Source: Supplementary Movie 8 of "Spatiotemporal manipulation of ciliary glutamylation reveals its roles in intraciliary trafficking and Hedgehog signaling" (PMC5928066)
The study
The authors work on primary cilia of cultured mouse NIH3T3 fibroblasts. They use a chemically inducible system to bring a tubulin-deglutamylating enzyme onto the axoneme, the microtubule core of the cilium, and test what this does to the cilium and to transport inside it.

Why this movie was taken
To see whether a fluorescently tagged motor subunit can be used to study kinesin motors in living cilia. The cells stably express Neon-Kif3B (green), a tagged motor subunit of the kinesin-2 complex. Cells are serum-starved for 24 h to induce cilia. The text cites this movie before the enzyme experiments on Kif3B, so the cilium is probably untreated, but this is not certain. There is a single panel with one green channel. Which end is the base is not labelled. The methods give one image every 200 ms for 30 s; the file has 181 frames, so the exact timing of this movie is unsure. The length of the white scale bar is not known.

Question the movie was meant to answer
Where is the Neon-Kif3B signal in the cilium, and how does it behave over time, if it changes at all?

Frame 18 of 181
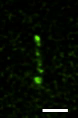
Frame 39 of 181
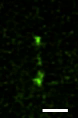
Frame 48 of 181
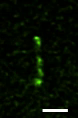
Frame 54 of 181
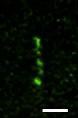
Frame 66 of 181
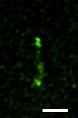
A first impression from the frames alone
A site about one third below the tip may be where kinesin-2 groups pause, start and change direction. Seen: Neon-Kif3B repeatedly stands alone at nearly the same fractional position (frames 11, 18, 54, 88-93, 119, 124-129, 170, 181). The first baseward group halts there (88-93) and the second baseward group starts there (124-129). Most candidate tipward shifts also begin near it (18 to 21, 100 to 109, 119 to 124, 170 to 171). None is traced from the base. Known: in mammalian primary cilia many doublets lose their B-tubule along the shaft, and polyglutamylation is concentrated on B-tubules. Inference: kinesin-2 may pause or exchange where the track changes from doublet to singlet or loses glutamylation, forming a distal shuttle with the tip. This would bear directly on the study's question. Flicker in a dim shaft could mimic it.

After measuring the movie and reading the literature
No special stopping site shown below cilium tip
In one cilium, two of two bright groups of motor protein drift slowly toward the base past a point about one third below the tip; a stop there is not shown, and that point is on average the dimmest part of the shaft.

What would settle this is missing: other Kif3B cilia, end markers and a tubulin marker. The figure of this experiment, Supplementary Fig. 12, is inside a docx whose image could not be opened; only its legend was read. The conclusions concern one cilium.

Neon-Kif3B marks both ends of an 8 µm cilium and a dim shaft. The first reader proposed that about one third below the tip kinesin-2 groups pause, start and reverse.

A drift-corrected kymograph shows two bright groups moving toward the base at 0.34-0.37 µm/s; both pass the site. The first, said to halt at frames 88-93, still advances at about 0.18 µm/s and is slower further on, near 0.44. Synthetic groups of steady speed look this slow at the site in about half of trials, and both real groups would do so together by chance about 28% of the time. The test is weak, so a brief halt is not excluded.

A stopping place should gather signal. This one is the dimmest part of the median shaft, with or without the two groups. Two measurements favour the site: relative to local brightness it has the most isolated frames of seven windows (54 of 181), and the highest persistence score. Both depend on the two groups: without them isolation falls to 17 of 116, fourth of seven, and the top score is the first group itself, in a test that every window passes. A spot stands out there because its surroundings are dark.

The second group becomes clear at the site, and its earlier path is unresolved. Start positions of tipward groups could not be mapped reliably. One tipward band seems to leave the base around frames 30-52, marginally above shuffled data, so 'none from the base' is doubtful.

In the control half of Movie 6, the one IFT88 train measured crosses the same fraction of another cilium without stopping, slowing about twofold near 0.32. Three of three trains thus slow in this region: a weak hint of a slow zone, within tracking error.

The source paper reports bidirectional Kif3B motion, and the passages read describe no site. Similar KIF3B speeds are known from kidney cell cilia, and in worms single IFT-dynein motors turn around with no hotspot. Any link to glutamylation or B-tubule ends is untested. What is seen is ordinary transport; the special site is not supported.

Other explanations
1. A distal zone where baseward trains slow without stopping (about 10%). FOR: 3 of 3 trains in two cilia. AGAINST: G1 is slower at 0.44; about 28% by chance for the Kif3B pair; different proteins and only 3 trains.
2. A true pause, start or reversal site, or distal shuttle (about 5%). FOR: G2 becomes clear at 0.28-0.31; highest persistence score is at the site. AGAINST: that score is G1, which still advances; brightness minimum; isolation ordinary outside G1 and G2; a possible tipward group from the base.
3. Doublet-to-singlet or glutamylation boundary as cause of 1 or 2 (1-2%, contained in them). Wholly untested: no marker in the movie. Fig. 8 draws glutamylation ending in the upper axoneme, as a model only.
4. Flicker with no motion (about 1%). AGAINST: directional power above both shuffles.
5. A bend or focus change dimming the shaft at 0.3; can coexist with the best explanation; not testable in one plane.

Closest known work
Nearest: PMC4171540 (passages opened): KIF3B and four other IFT proteins move both ways at about 0.45 µm/s in IMCD-3 cilia. Same motor and kind of cilium; no fixed site in the passages read. Left as new after it and the source paper: nothing established.
PMC5928066 (source; opened as listed): bidirectional Kif3B motion; similar retrograde IFT88 speed; no site proposed.
PMC5331336 (passages opened): in C. elegans, single IFT-dynein motors pause in 13-14% of runs (mean 0.71 s) and turn from tipward to baseward at all positions with no hotspot. Same question about position; different organism and motor.
PMC7970040 (passages opened): review that draws glutamylated doublets near the base becoming non-glutamylated singlets in middle and distal parts, and cites Kiesel 2020 (not opened) for trains on A-tubule singlets in MDCK cilia. The boundary idea exists; no stop there in the passages read.

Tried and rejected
- Constant-speed line scan for tipward starts: top hit (frame 98, 0.27, 0.3 µm/s) contaminated by the bright baseward band, so start positions of tipward groups were not mapped; that part of the finding stays untested. An earlier version crashed.
- Fixed-threshold isolation count favours bright positions; repeated with a relative threshold, which is less unfavourable to the site.
- Persistence score not used as proof of a halt: every window passes its shuffle.
- First Movie 6 tracker locked onto the tip; replaced by a seeded one.
- Fourier filters smear along the chosen slope; used for total power only.
- Higher temporal autocorrelation at 0.28-0.44, which would fit dwelling, is also what two slow bands crossing there give.

